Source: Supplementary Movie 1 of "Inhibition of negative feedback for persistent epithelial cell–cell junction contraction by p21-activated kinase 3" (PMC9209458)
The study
The authors film the A8a epithelium, a sheet of cells next to the male genitalia of living Drosophila pupae, while the genitalia rotate during metamorphosis (about 24 to 36 h after puparium formation, 25 °C). They study cell–cell junctions, actin and myosin II there, and test what the kinase Pak3 does by depleting it.

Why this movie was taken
It is the control, with no Pak3 RNAi, for comparison with a matching film of Pak3 RNAi cells. E-cadherin, a central component of adherens junctions, is tagged with GFP at its own gene (E-Cad::GFP knock-in) and appears white on black, so it marks cell outlines. The flies also carry AbdB-Gal4 driving a cyan nuclear histone marker (H2B::ECFP), which the caption does not list as displayed. Single panel. Each frame is a maximum projection at the level of the adherens junctions (1 µm z steps), from a spinning-disc confocal. The printed clock, read as min:s, runs from 00:00 to 58:40, about 20 s per frame. Scale bar 10 µm. Image orientation is not stated.

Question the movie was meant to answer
How do the lengths, directions and contacts of individual cell–cell junctions behave over time in control A8a cells?

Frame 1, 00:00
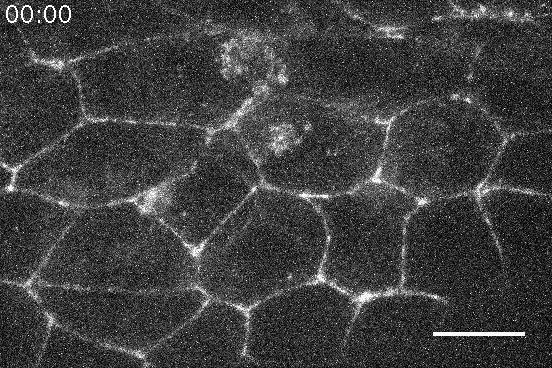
The A8a epithelium is a single-layered sheet beside the male genitalia, and its cells must stay attached while neighbours rearrange. E-cadherin molecules on adjoining cells bind each other and connect through catenins to cortical actin. Myosin II pulls on that actin and can shorten a junction, while adhesion, actin organisation and pressure from the cells oppose or redirect the pull. Earlier work on this tissue showed that left–right-biased junction remodelling lets cells slide past one another as the genitalia rotate. This control film shows how junctions normally shrink, grow and swap partners, the baseline for judging Pak3 loss.

At the start the sheet is cohesive: E-Cad::GFP traces mostly continuous borders around polygonal cells roughly 10–15 µm across. Many borders are straight or gently bowed, as expected of contacts under tension. E-cadherin is uneven along them and often brighter at vertices. Long borders coexist with a few only 2–4 µm long, which are candidates for neighbour exchange, although one frame cannot show whether they are shrinking or growing. One border beside the central small cell fades out, perhaps because it leaves the projected planes. A broad bright patch at one vertex may be a tilted contact or a constricted apex, and the granular clusters could be internalised E-cadherin or cell debris.

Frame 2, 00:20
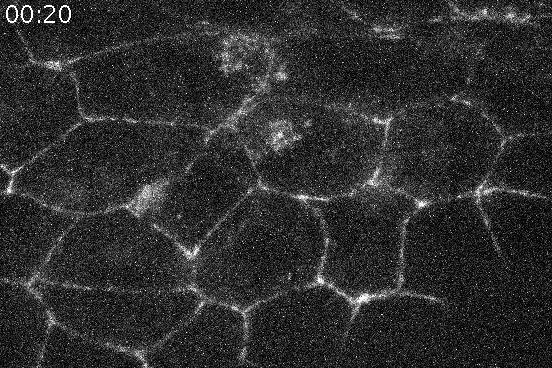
The A8a sheet keeps the same neighbour contacts over these 20 s: no junction collapses to a single vertex and no new one opens. The short borders persist at about their starting length, including the one of roughly 2–3 µm at the tissue's left edge, so none can yet be called shrinking or growing. Vertices move by only a few tenths of a micrometre, mostly together, which suggests tissue drift more than local pulling by myosin II. Contractile pulses in other epithelia usually last a minute or more, so one interval would catch only part of one.

E-Cad::GFP is slightly dimmer across the whole field, which points to imaging rather than cadherin loss. Beside the small central cell, the border that faded out earlier is now faintly traceable, while another thins near the bright patch. This favours contacts tilting in and out of the projected planes over junctions breaking.

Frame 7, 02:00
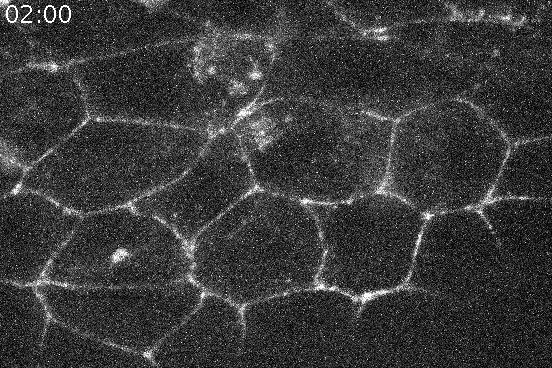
The A8a junctions hold their contacts for another 100 s, while a separate body passes across them. The bright patch beside the small central cell stays near the vertex until about 01:00, then compacts, crosses the neighbouring border and lies several micrometres away, over the next cell, by 02:00. The border and vertex remain behind, continuous and undistorted, so this was not the tilted contact or constricted apex I suggested earlier. It is probably debris or part of a motile cell, perhaps a haemocyte, above or below the junctions; a large vesicle moving within one cell would not cross a border. The granular clusters also shift and change shape independently of the outlines.

The central cell's formerly faint borders are now traceable, supporting recovery into the projected planes. At its upper end, the diffuse E-Cad::GFP band resolves into a short, bright contact. The left-edge short junction changes little in length while both vertices shift together, so the sheet moves without a clear neighbour exchange.

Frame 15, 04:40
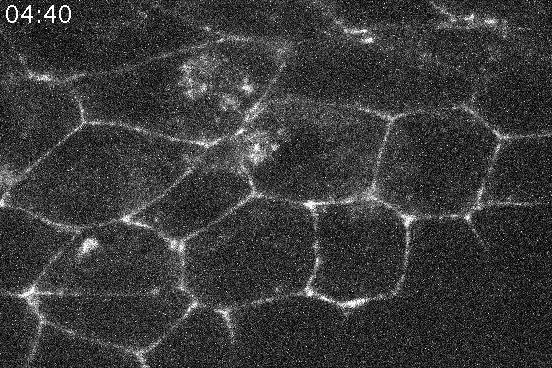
The A8a cells now change junction length without changing partners, so individual contacts are remodelling as well as drifting with the sheet. In the squarish cell right of centre, the edge facing its upper neighbours shortens by about a fifth, mostly before 03:00, then stays near that length. Meanwhile its left border lengthens, which suggests a change in shape more than uniform apical constriction. A brief pull by junctional actomyosin, then held, could cause this, though neighbours pushing or pulling would look similar; myosin II is not shown.

Another border, on the lower left side of the small central cell, shortens similarly but mainly after 03:40, so the junctions are not acting in step. That cell's upper left border loses its bow at nearly constant length, probably as the balance of tension and pressure shifts. Blurring at its upper end leaves possible contact growth there unresolved.

The compact body keeps moving across its cell, stretching and rounding again while nearby junctions stay intact, still consistent with something outside the junctional network.

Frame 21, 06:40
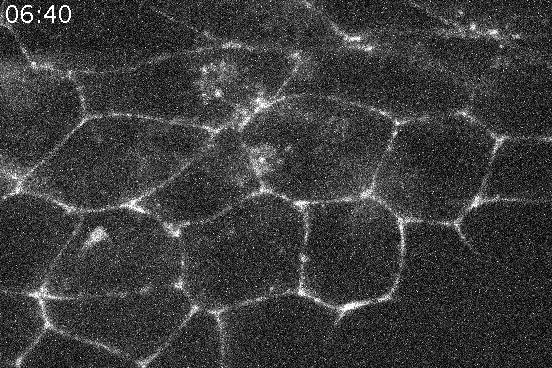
The A8a cells keep remodelling contacts individually: one short junction opens while others shrink, without a completed partner exchange. At the upper right corner of the dark cell right of the squarish cell, the short contact roughly doubles to about 3 µm, mostly by 05:40. Its two vertices separate, so this is real growth beyond drift.

Elsewhere, the contact beneath the granular cell, between the small central cell and the squarish cell, holds its length until about 05:40, then loses roughly a quarter. A short contact at the lower left corner of the large central cell, which lies just left of the squarish cell, shrinks by a similar fraction more steadily. It has fallen from about 4.5 to 2.6 µm since the start, making it a candidate for exchange. Junctional myosin II could drive the shortening, but the lower right cells also shift toward the centre as the left cells approach, so tissue-scale compression could contribute.

The small cell's lower left border keeps shortening, whereas its lower right border bows slightly, possibly from reduced tension. Granules reach the bright upper contact in projection, so its brightness need not mean E-cadherin recruitment.

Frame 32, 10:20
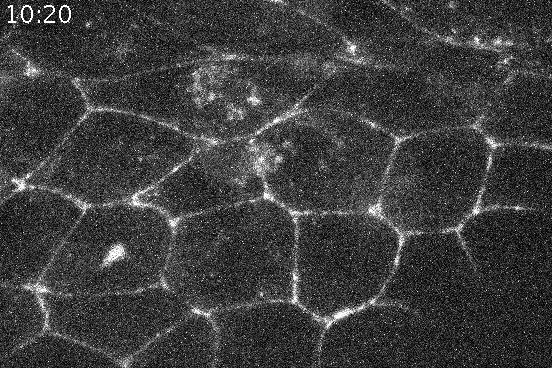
The A8a junctions now divide into those that reverse and those that keep shrinking. The squarish cell's contact with the granular cell above it had shortened, but regrows by about a fifth, mainly before 08:40, so shrinkage over a few minutes does not commit a contact to neighbour exchange. Such reversals probably reflect brief imbalances between junctional actomyosin pull and opposing forces from neighbours, with no ratchet holding each change.

The candidate at the large central cell's lower left corner instead loses nearly half its remaining length, reaching about 1.4 µm, while the border beside it lengthens by roughly half after 08:40. At the upper right corner of the upper right cell, a contact halves to about 2.4 µm, and the short contact at the tissue's left edge shrinks almost to a bright point. The contact that opened earlier on the dark cell stays near 3 µm.

The bright contact atop the granular cell grows by about a third, straightens and stays bright as granules move off it, so its E-Cad::GFP is largely junctional. The compact body dims, then rebrightens, as expected if it moves in depth.

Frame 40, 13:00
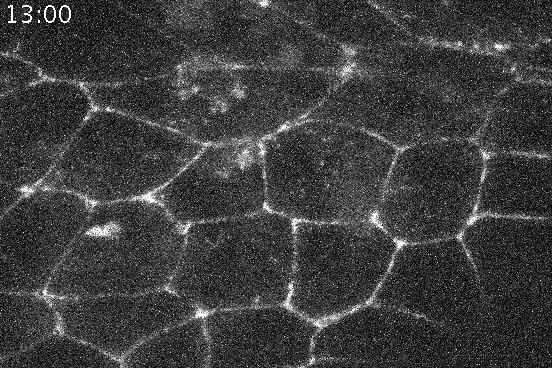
Two A8a contacts now collapse to the resolution limit. The candidate at the large central cell's lower left corner shrinks until its two vertices are indistinguishable by about 11:40 and stays merged through 13:00, while the adjoining border that had lengthened keeps its length. The short contact at the tissue's left edge also closes to a bright four-cell point. Either could be the shrinking half of a neighbour exchange, but no new contact has clearly opened, and the old ones could still reopen. Actomyosin pull along the borders is the likely driver.

Other contacts change separately. The small central cell's upper contact lengthens by roughly a third, though granules blurred its ends earlier, while its long upper left border loses about a fifth, from 10.7 to 8.5 µm. The squarish cell's strongly labelled bottom edge lengthens modestly and loses much of its E-Cad::GFP after about 12:00. Dilution along a growing contact, cadherin turnover or a tilt out of plane could each explain this.

The granules shift off the small cell's right border, leaving it straight and continuous, so they probably lie at another depth.

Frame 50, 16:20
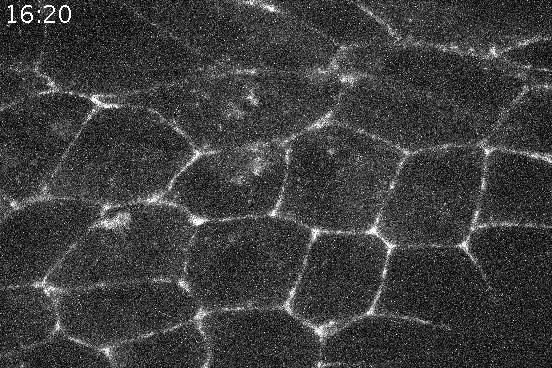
One A8a neighbour exchange now appears complete, and more contacts approach collapse. At the tissue's left edge, the bright four-cell point opens into a side-to-side contact nearly 3 µm long by 15:00. It joins the cells above and below the point and separates the two that had shared the old, upright contact. The merged vertex at the large central cell's lower left still has not opened. Such pauses could mean that pull has closed the old junction before forces can extend a new one. The shrinking contact at the upper right corner of the upper right cell falls to about 1 µm, almost a four-cell point.

The small central cell's upper contact grows by about half, largely by 14:40, while its upper left border shortens by a further fifth. After 14:40, the squarish cell's top edge loses about a quarter of its length as the adjoining contact, between the large central cell and the granular cell above it, ends longer: their shared vertex slides. Unequal actomyosin pull could drive this, as could neighbour movement.

Farther left, a short upright contact at the tapered end of a long upper cell shrinks from about 3 to below 1 µm, while the next cell's upper right border arches outward, suggesting altered pressure or reduced tension.

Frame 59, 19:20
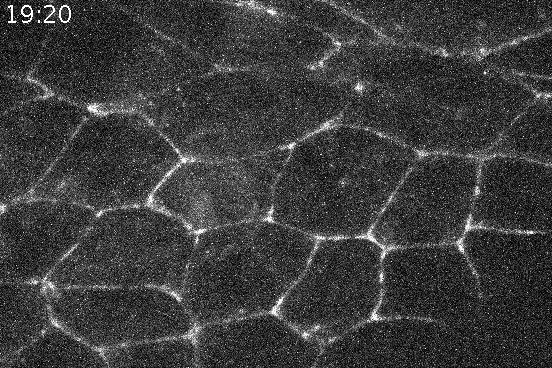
The A8a cells mainly redistribute length between neighbouring contacts as vertices slide unevenly and cells shear. Since the start, the upper cells have slid about 4 µm to the right of those below while staying attached, movement of the kind expected as the tissue turns around the genitalia. The granular cell above the large central cell broadens at the top as its upper right vertex moves away from its centre. Its right border lengthens by roughly a tenth, while the upper right cell's top edge loses about a quarter, mostly by 18:00. Pull along that shrinking edge could do this, but so could the broadening cell being stretched or pushed.

The squarish cell becomes more trapezoidal: its lower left vertex moves outward and its left border tilts and bows while its top edge stays short. This suggests uneven forces rather than uniform apical constriction. Two more contacts close to four-cell points: the one at the tapered cell's end by about 17:00, leaving its tip as a thin wedge, and the one at the upper right cell's corner by about 18:20. Neither clearly opens, nor does the older merged vertex at the large central cell's lower left.

Granules leave the long upper cell across its upper border, and a different diffuse patch later drifts over a vertex spanning several cells. The contacts beneath persist, strengthening the case for motile material outside the junctional plane, perhaps haemocytes or debris.

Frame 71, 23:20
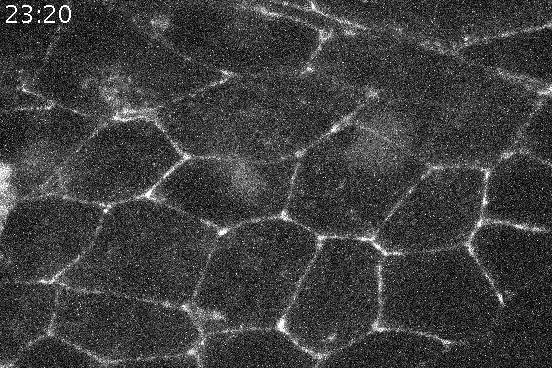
The A8a sheet now shows new partners meeting. At the upper right corner of the upper right cell, the four-cell point of 19:20 opens into a contact about 4 µm long, which joins the cell above to the cell on the right and parts the former pair. The merged vertex at the large central cell's lower left resolves into two vertices after 22:00. The contact between them, about 2 µm by 23:20, joins the cells to its left and below, which had not touched before. Both are growth halves of neighbour exchanges, after pauses of a minute or two and about ten minutes. By contrast, the squarish cell's upper right contact has shortened from nearly 6 µm at the start to about 2 µm, but still lies between the same cells.

The small central cell's lower left border lengthens by over a third, mostly by 21:20, while its bottom edge shortens modestly. Their shared vertex slides, probably under unequal actomyosin pull or a push from neighbours. Farther left, the tapered cell's tip thins until its two borders run nearly parallel.

Diffuse bodies cross borders several micrometres apart within a minute or so, and a bright one enters at the left. The borders persist, which again favours haemocytes or debris outside the junctional plane.

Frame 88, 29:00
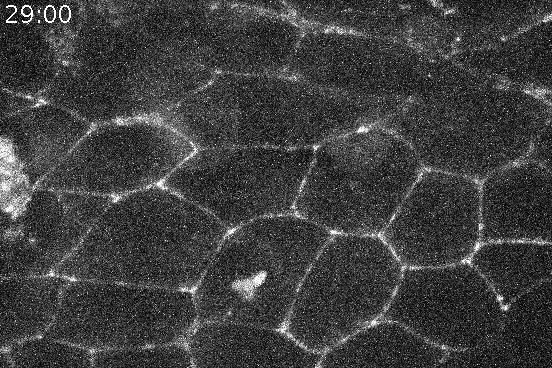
One A8a contact that had nearly closed now regrows: the short border at the upper right corner of the squarish cell, the large central cell's right neighbour, lengthens about twofold, from 2 to about 4.5 µm. It still joins the squarish cell to the upper right cell, the same pair as at the start, so a contact can lose two-thirds of its length and recover without changing partners.

The growth takes length from adjoining contacts. The upper right cell's bottom edge and the squarish cell's right border each shorten by about a fifth as their shared vertex slides outward, and the right border also bows. Unequal actomyosin pull could drive this, as could pushing by the cells that gain contact. The truly new contact at the large central cell's lower left meanwhile doubles to about 4 µm.

Farther left, a cell's strongly labelled top contact lengthens by about a third. It had been two parallel borders flanking the tapered cell's tip; these merge as the tip withdraws, so the cells above and below now meet directly. This carries another exchange into its growth half, and two closely apposed borders could explain the brightness without added E-cadherin. A diffuse body near the large central cell's lower left vertex compacts and crosses into that cell's outline, leaving the border behind it intact.

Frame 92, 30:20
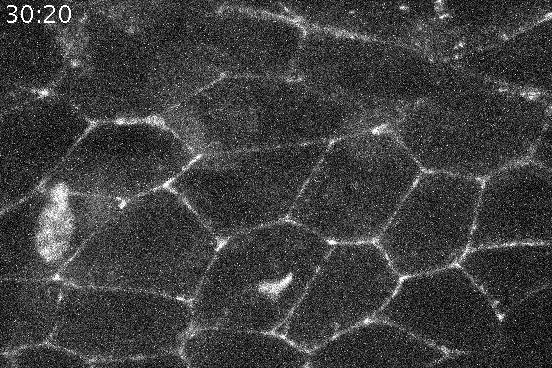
The A8a sheet now shears locally: cells in its upper part move right relative to those just below while neighbour contacts hold. The cell above the large central cell and to its right shows this best. Its upper left vertex moves steadily right by about 1.7 µm and its lower left vertex moves left, so its left border tilts and lengthens by about a quarter. Its upper right border loses its bow and straightens, consistent with more tension or less pressure inside. Forces from the rotating genitalia and local actomyosin could both contribute.

The regrowing contact on the right neighbour extends a little further, by roughly 15%, while the adjoining bottom edge of the upper right cell shortens by a similar fraction, which favours continued growth over flicker.

The large granular body at the left travels about 8 µm in 80 s and changes shape. The vertex and border it had covered emerge intact, which fits a haemocyte or similar motile cell outside the junctional plane.

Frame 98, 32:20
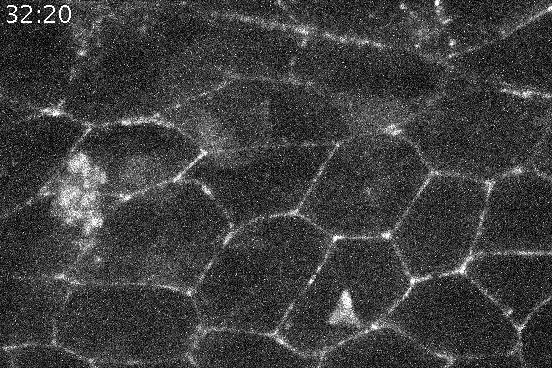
The A8a cells now relax part of their recent deformation, while the regrowing contact keeps extending. In the cell above and right of the large central cell, the left border loses about a tenth of its length as its lower vertex moves back to the right, so the earlier shear was partly reversible. The large cell's right neighbour regains about a sixth of its top edge, mostly by 31:40, and its regrowing upper right contact lengthens by roughly a tenth, back to the length it had at the start.

Below the cell with the strongly labelled top contact, one cell's straight upper right border progressively arches outward, while its ends move slightly closer. That suggests the border slackened, with less actomyosin tension, or that pressure rose inside the cell; the outline cannot separate these.

The compact body crosses into the right neighbour without breaking its border. The large granular body spreads into lobes and hides nearby borders, consistent with a motile haemocyte, though disintegrating debris remains possible.

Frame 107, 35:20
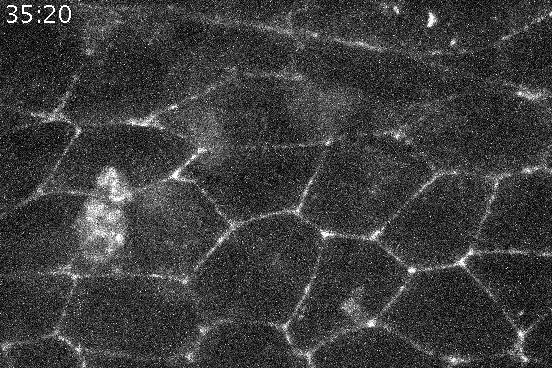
The A8a cells again trade length between neighbouring contacts, and the previously growing junction pauses. The short border between the large central cell and its upper right neighbour shrinks steadily by about a quarter, while the neighbour's lower right border lengthens by roughly a tenth. The vertices joining these borders slide left together, leaving the edge between them almost unchanged. This could be local actomyosin pull along the shrinking contact or lateral pushing by adjacent cells. The regrown contact on the right neighbour tilts but stays near its former length, so its growth is intermittent.

At the large cell's lower left, a border lengthens by about a third, mostly after 34:00, and looks faint, perhaps from E-cadherin dilution or tilt. The formerly arched border farther left straightens, so its slackening or the pressure difference was temporary.

The granular body moves off another intact border, while the compact body fades and partly returns without disturbing junctions, consistent with movement in depth.

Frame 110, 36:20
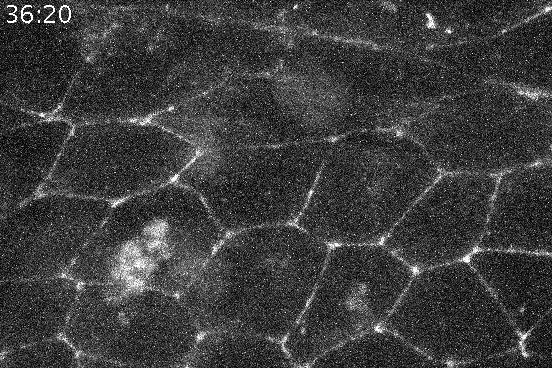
The A8a cells reverse part of their earlier length change while stretching across the row above the large central cell. The border between that cell and its upper right neighbour, which had been shrinking, regains about a sixth of its length. The upper right neighbour's left border also lengthens steadily by about a fifth. Their shared vertex moves down, away from the upper vertices, which hardly shift, so the cells deepen locally rather than just drift. Weaker actomyosin pull along these contacts could allow this, as could traction from the lower cells. The regrown contact on the right neighbour shows no further growth, still paused.

The large granular body glides about 6 µm, uncovering an intact vertex and the border below it between two cells. A small piece appears beyond its lower end, across a border, and looks separate by 36:00. A haemocyte process linked out of plane or shed debris could explain it. A diffuse body travels alongside and leaves the lower part of the large cell's upper left border hard to trace, so loss of E-cadherin there cannot be inferred.

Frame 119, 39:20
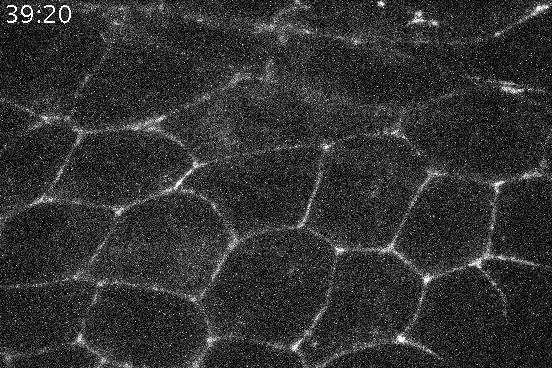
The A8a cells shear back while keeping their partners: the upper row moves left relative to the cells below, by under 1 µm, opposing the earlier shear. The large central cell's upper right neighbour loses about a tenth of its left border, undoing part of its recent lengthening, and the large cell's right border bows outward from about 37:20. Lower tension there or higher pressure in the large cell could explain the bowing. The regrown contact on the right neighbour grows by perhaps a tenth, too little to call renewed extension.

Between 38:40 and 39:20 the granular, compact and most diffuse bodies disappear together while the field's signal drops in a single 20 s step, and junctions at the lower right also fade. A shift in imaged depth probably explains this better than clearance, and some of the late vertex movement may come from it too. The bodies therefore probably lie at a different depth from the junctions, though their identity remains open. The large cell's upper left border, hard to trace before, was already clearer by 38:00 and is now continuous, so its E-cadherin had been obscured rather than lost.

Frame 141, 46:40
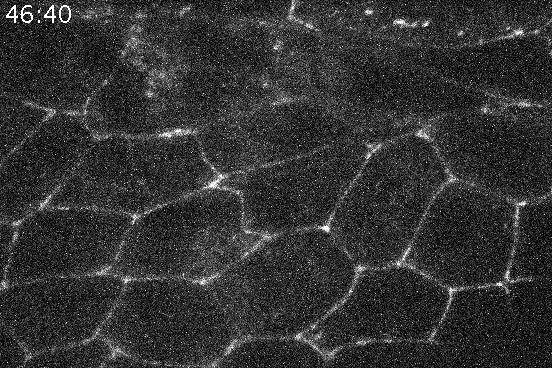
The A8a sheet shears modestly, with upper cells moving right by under 1 µm relative to the lowest ones, and two short contacts shrink almost to four-cell points. At the upper right corner of the large central cell's left neighbour, a contact of roughly 3 µm loses more than half its length, mostly by 43:00, then stays a bright stub. It is the remnant of the small central cell's upper left border, which was over 10 µm long at first and has shortened with only brief pauses. At the lower right corner of the upper right cell, the contact that opened early in the film closes: its two vertices converge and are indistinguishable by about 45:20. Both may be shrinking halves of exchanges, probably driven by junctional actomyosin with help from neighbouring movement; no new contact has opened at either.

The right neighbour's top edge shortens by about a fifth, mostly by 44:20, while its regrown contact lengthens by perhaps 15% with fluctuations.

The left neighbour's border with the cell above the central cell kinks by 46:40, suggesting low tension or uneven tilt. The central cell's lower left border becomes diffuse, so tilt or E-cadherin dilution is possible. A granular body reappears at the upper left from 41:40, confirming that its absence was not clearance of all such material.

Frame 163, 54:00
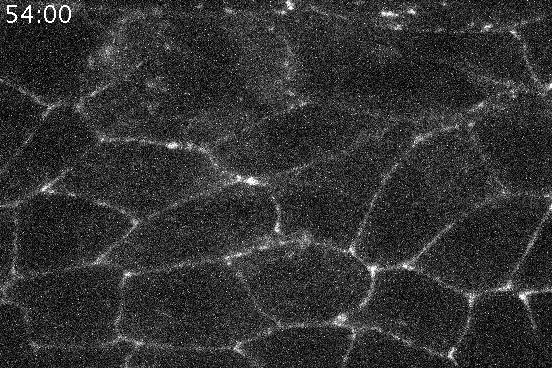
The A8a sheet now carries two neighbour exchanges through both halves. The bright stub at the upper right corner of the large central cell's left neighbour, which had shrunk obliquely, becomes a side-to-side contact of about 2.5 µm after about 51:40. The left neighbour now meets the cell above the stub, separating the former partners. E-Cad::GFP stays strong there, so adhesion probably persists as pulls from the surrounding cells extend the new contact. The four-cell point at the right opens after about 50:00 along a new axis. The squarish cell's right-hand neighbour now meets the cell to its upper right, and the pair that shared the old contact is parted.

The central cells shift right together, with no consistent shear between rows. The central cell flattens: its upper right border loses nearly half its length, most abruptly after 52:40, and its lower right border about a third. Actomyosin pull or compression could explain both. A short contact at the squarish cell's lower left corner halves to about 2 µm. The regrown contact on the squarish cell grows by about a quarter.

The kinked border smooths into a curve. The central cell's diffuse lower left border is traceable again from 48:00, favouring tilt or obscuring material over E-cadherin loss.

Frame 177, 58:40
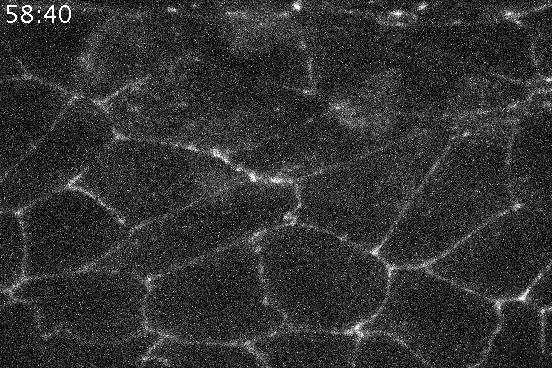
The A8a sheet keeps both newly opened contacts to the end, which supports true partner exchange over flicker. The side-to-side contact between the central cell's left neighbour and the cell above it lengthens from about 2.5 to 4.5 µm, mostly by 57:00, then holds and stays rich in E-Cad::GFP. The new contact at the right also extends to about 2.5 µm. The squarish cell's upper right contact, still between its original partners, grows to about 9 µm as the adjoining edge of the upper right cell shortens by about a third. At the squarish cell's lower left corner, another contact shrinks to nearly a four-cell point.

The left neighbour's right border shortens and crumples into a zigzag at its lower end from 55:40, suggesting slack there: length was probably lost faster than membrane and cadherin were removed. In other fly epithelia, straight junctions during shortening depend on endocytosis and actomyosin (PMC6291457). The central cell reverses its flattening and deepens, while its left border turns upright and kinks.

Over the film, control junctions fluctuate, reverse and stretch with tissue shear, and several exchange partners, yet the adhesive network stays connected. Myosin II's share in driving this remains inferred.

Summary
The A8a epithelium remodels while remaining a connected sheet. E-cadherin joins neighbouring cells and links to actin; actomyosin pull, cell pressure and tissue forces probably set each junction's length, though E-Cad::GFP shows only the adhesive outlines. Upper cells slide about 4 µm to the right of lower ones by 23:20, then partly slip back by 39:20. During this, at least six contacts appear to exchange partners. One at the left edge closes by about 12:00 and opens side to side by 15:00. One at the large central cell's lower left closes by 11:40 and reopens between new partners after 22:00. One at the upper right cell's corner closes by 18:20 and opens by 23:20. A tapered cell's end contact closes by 17:00, and its neighbours then meet along a lasting contact. The small central cell's upper left border shrinks from over 10 µm to a stub by 46:40, then gives a side-to-side contact after 51:40. A contact at the right opens early, closes by 45:20 and opens along a new axis after 50:00. The squarish cell's upper right contact instead shrinks from 6 to 2 µm by 23:20 and regrows to 9 µm between the same cells. Late on, some borders kink, but adhesion shows no lasting gap.

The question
The movie answers this well for this field. Most control junctions change length individually, and adjoining contacts often trade length as their shared vertex slides. Some reverse within minutes, as at 10:20 and 32:20, and one recovers fully without exchange (23:20–32:20). Others shrink to a four-cell point, pause for one to ten minutes and open along another axis between new partners. The clearest cases are the lower left contact (00:00–29:00) and the stub (10:20–58:40), whose parent border shortens over about 40 minutes with only brief pauses. Directions also change as borders tilt with the sliding sheet. Unstated orientation and one small field leave directional bias and general exchange frequency unresolved, and Pak3's effect requires the matching film.

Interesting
Granular and compact bodies cross cell outlines while borders persist, as during 00:20–02:00 and 36:20, and vanish together in one step near 39:00. I am fairly confident that they lie outside the junctional plane, but less so that they are haemocytes. A haemocyte marker and full z-stacks could test this.

Some control borders bow, kink or zigzag, most clearly from 55:40 to 58:40; the study's close-up control film shows similar bends. Junctions may slacken when vertices approach faster than membrane and cadherin are removed. I am moderately confident in slack, but tilt could contribute. Laser-cutting curved and straight borders and comparing recoil, with myosin II and membrane markers imaged together, would help.

Exchanging contacts look rich in E-Cad::GFP. At the tapered cell's tip (17:00–32:20), two borders run side by side and merge, so crowding can brighten a contact without added cadherin. The stub (43:00–58:40) could be similar, or could concentrate E-cadherin to preserve adhesion. Confidence in either is low to moderate. Photobleaching, with a membrane marker for normalisation, could separate delivery from crowding.

